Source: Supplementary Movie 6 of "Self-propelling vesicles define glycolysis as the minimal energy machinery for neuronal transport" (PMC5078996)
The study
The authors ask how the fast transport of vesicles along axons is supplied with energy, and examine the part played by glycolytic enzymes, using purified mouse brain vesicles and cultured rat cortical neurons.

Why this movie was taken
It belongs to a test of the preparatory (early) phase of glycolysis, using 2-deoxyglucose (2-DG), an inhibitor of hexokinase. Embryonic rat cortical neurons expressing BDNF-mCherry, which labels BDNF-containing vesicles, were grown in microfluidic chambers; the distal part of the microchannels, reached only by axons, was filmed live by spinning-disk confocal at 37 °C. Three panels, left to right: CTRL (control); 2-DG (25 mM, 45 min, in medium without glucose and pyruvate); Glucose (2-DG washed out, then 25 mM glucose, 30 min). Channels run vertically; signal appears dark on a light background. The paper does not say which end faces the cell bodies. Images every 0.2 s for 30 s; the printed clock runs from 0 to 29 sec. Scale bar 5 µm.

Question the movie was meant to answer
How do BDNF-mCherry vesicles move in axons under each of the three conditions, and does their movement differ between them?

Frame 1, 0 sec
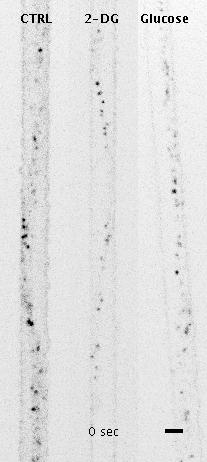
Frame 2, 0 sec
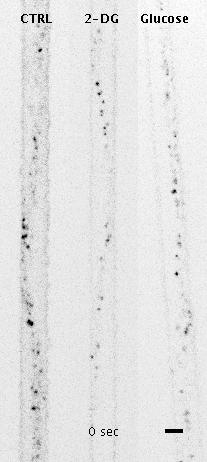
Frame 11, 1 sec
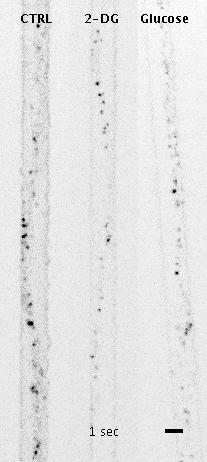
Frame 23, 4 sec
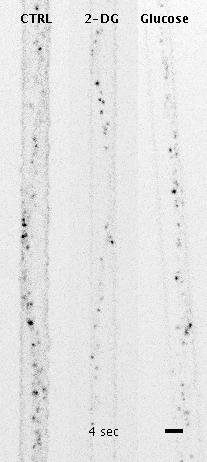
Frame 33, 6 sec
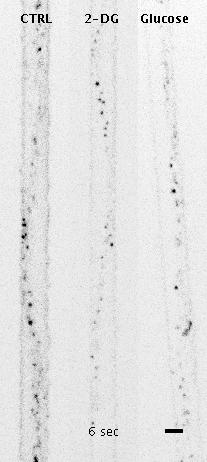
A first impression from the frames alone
2-DG leaves few movers, but those move at control-like speed. Seen: most vesicles hold still, yet at least two travel many micrometres with bursts of about 2-4 µm/s, similar to control. Established: motor speed depends on ATP in a saturable way, so a uniform deep shortage should slow every run. Inference: the inhibitor may act on starting or maintaining runs, or individual vesicles may differ in fuel supply. The second option bears directly on enzymes carried by vesicles, but a moderate shortage is enough to explain it.

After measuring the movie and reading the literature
Sugar-starved axon: few vesicles travel far
In the single channel treated with a blocker of sugar use, only three vesicles were seen to travel far, at speeds inside the range of the untreated channel, but there are too few of them to tell whether runs were slowed as the paper reports or spared.

What came out against the reading first. There is one 2-DG channel in one movie. The share of signal that stays in place for 10-20 s is no higher than in control, so 'most vesicles hold still' does not mark the drug. And whether runs are slower or spared cannot be settled here.

What is seen. Three vesicles in the 2-DG channel make long trips. The row leaver holds still until frame 52, then covers 11.8 µm at about 3.7 µm/s and slows to a creep; part of this is read while it passes other spots. The faint lower vesicle covers 31.5 µm in runs of 1.7-2.6 µm/s. A third, very faint one goes 15 µm at 3.6 µm/s. Drift and repeated frames do not explain them.

Per vesicle these three average 3.15 µm/s against 3.35 for 13 control vesicles (P=1.0), which fits the first reader's words. With two short slow movers added it is 2.42 (P=0.20), and run by run the ratio to control is 0.73 (0.53-0.98) with no 2-DG run above 4 µm/s. Power for the published slowing was 41%. Both readings survive.

Movement events are fewer: 10 in 2-DG, 48 in control, 84 after glucose, and planted fast spots were recovered in 59 of 60 trials. But the control channel holds more vesicles; per detected spot the deficit is 1.6- to 3-fold, and most of the 10 events belong to one vesicle. In three knockdown movies the silenced panels gave 2, 0 and 0 events against 14, 8 and 9 in their controls, none above 3.5 µm/s. Control panels also vary among themselves, and the paper's own example 2-DG kymograph has many runs, so variation between channels is a strong rival.

The likeliest account is a partial energy shortage. The paper plots slower but persisting movement, and its authors told reviewers that the block was incomplete by design. A later study of APP vesicles under 2-DG found very few mobile vesicles and lower velocity together. That remaining ATP permits fast runs follows from saturable motor kinetics (established knowledge), but ATP was not measured here.

Untested: a selective effect on run starts, and differences in fuel carried by individual vesicles. Control vesicles are equally mixed, and no enzyme was imaged, so the latter has no support here. The source counted only moving vesicles, so run frequency under 2-DG is unreported for BDNF; this movie alone cannot supply it.

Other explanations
1. Channel-to-channel variation, about 25%. For: n=1 channel per condition; CTRL holds more vesicles, and normalising shrinks the deficit to 1.6-3 fold; Glucose exceeds CTRL too; si-CTRL panels range 8-14 events and 1-9 fast ones; the paper's example 2-DG kymograph shows many runs, some steep. Against: same direction as pooled Fig 4b speeds and PMC10823734.
2. Selective effect on starting or sustaining runs, in-run speed spared, about 10%. For: three long movers match CTRL per vesicle. Against: pooled Fig 4b speeds (151+165 2-DG tracks) are lower; run-wise ratio here 0.73; no 2-DG run above 4 µm/s.
3. Vesicles differ in carried fuel supply, about 2%. For: runners and stationary neighbours share a channel. Against: CTRL is equally mixed (1.6-5.7 µm/s beside stationary spots); no enzyme imaged.
4. Medium change (HEPES salts without glucose and pyruvate; no buffer-only control described), about 3% alone: untested.
5. Missed fast vesicles: excluded for amplitude 15 and above, not below.

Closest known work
Nearest: PMC10823734 (NMNAT2, 2024; opened): 2-DG in glucose-free buffer with methyl-pyruvate, APP-EGFP in distal cortical axons; more stationary/pausing vesicles, very few mobile, lower velocity. Differs: cargo, pyruvate, and brief stops are included in velocity. Left as new: only whether in-run speed is spared for BDNF vesicles, which this movie cannot decide. PMC5078996 (source, opened): same experiment, speed only. PMC2515853 (creatine kinase B, opened): motile fraction changed with velocity unchanged, but for mitochondria, and more became motile; APP unchanged. PMC10246254 (preprint of NMNAT2 study): seen in search, not opened.

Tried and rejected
Line filter against a time-shuffled null: did not beat the null because shuffling makes stationary spots flicker. Residual detector at scores 1.2-2.1: counts near or below null; only score 3 used. Raw five-fold deficit: withdrawn after dividing by vesicle number. 'Run speed is a quarter lower in this movie': withdrawn as a firm statement, because it rests on two short slow tracks and non-independent runs. Correlation test for a more static 2-DG channel: came out against. A first combined rerun gave no output and was split. Waypoints were chosen by eye, favouring clear runs in CTRL and Glucose.

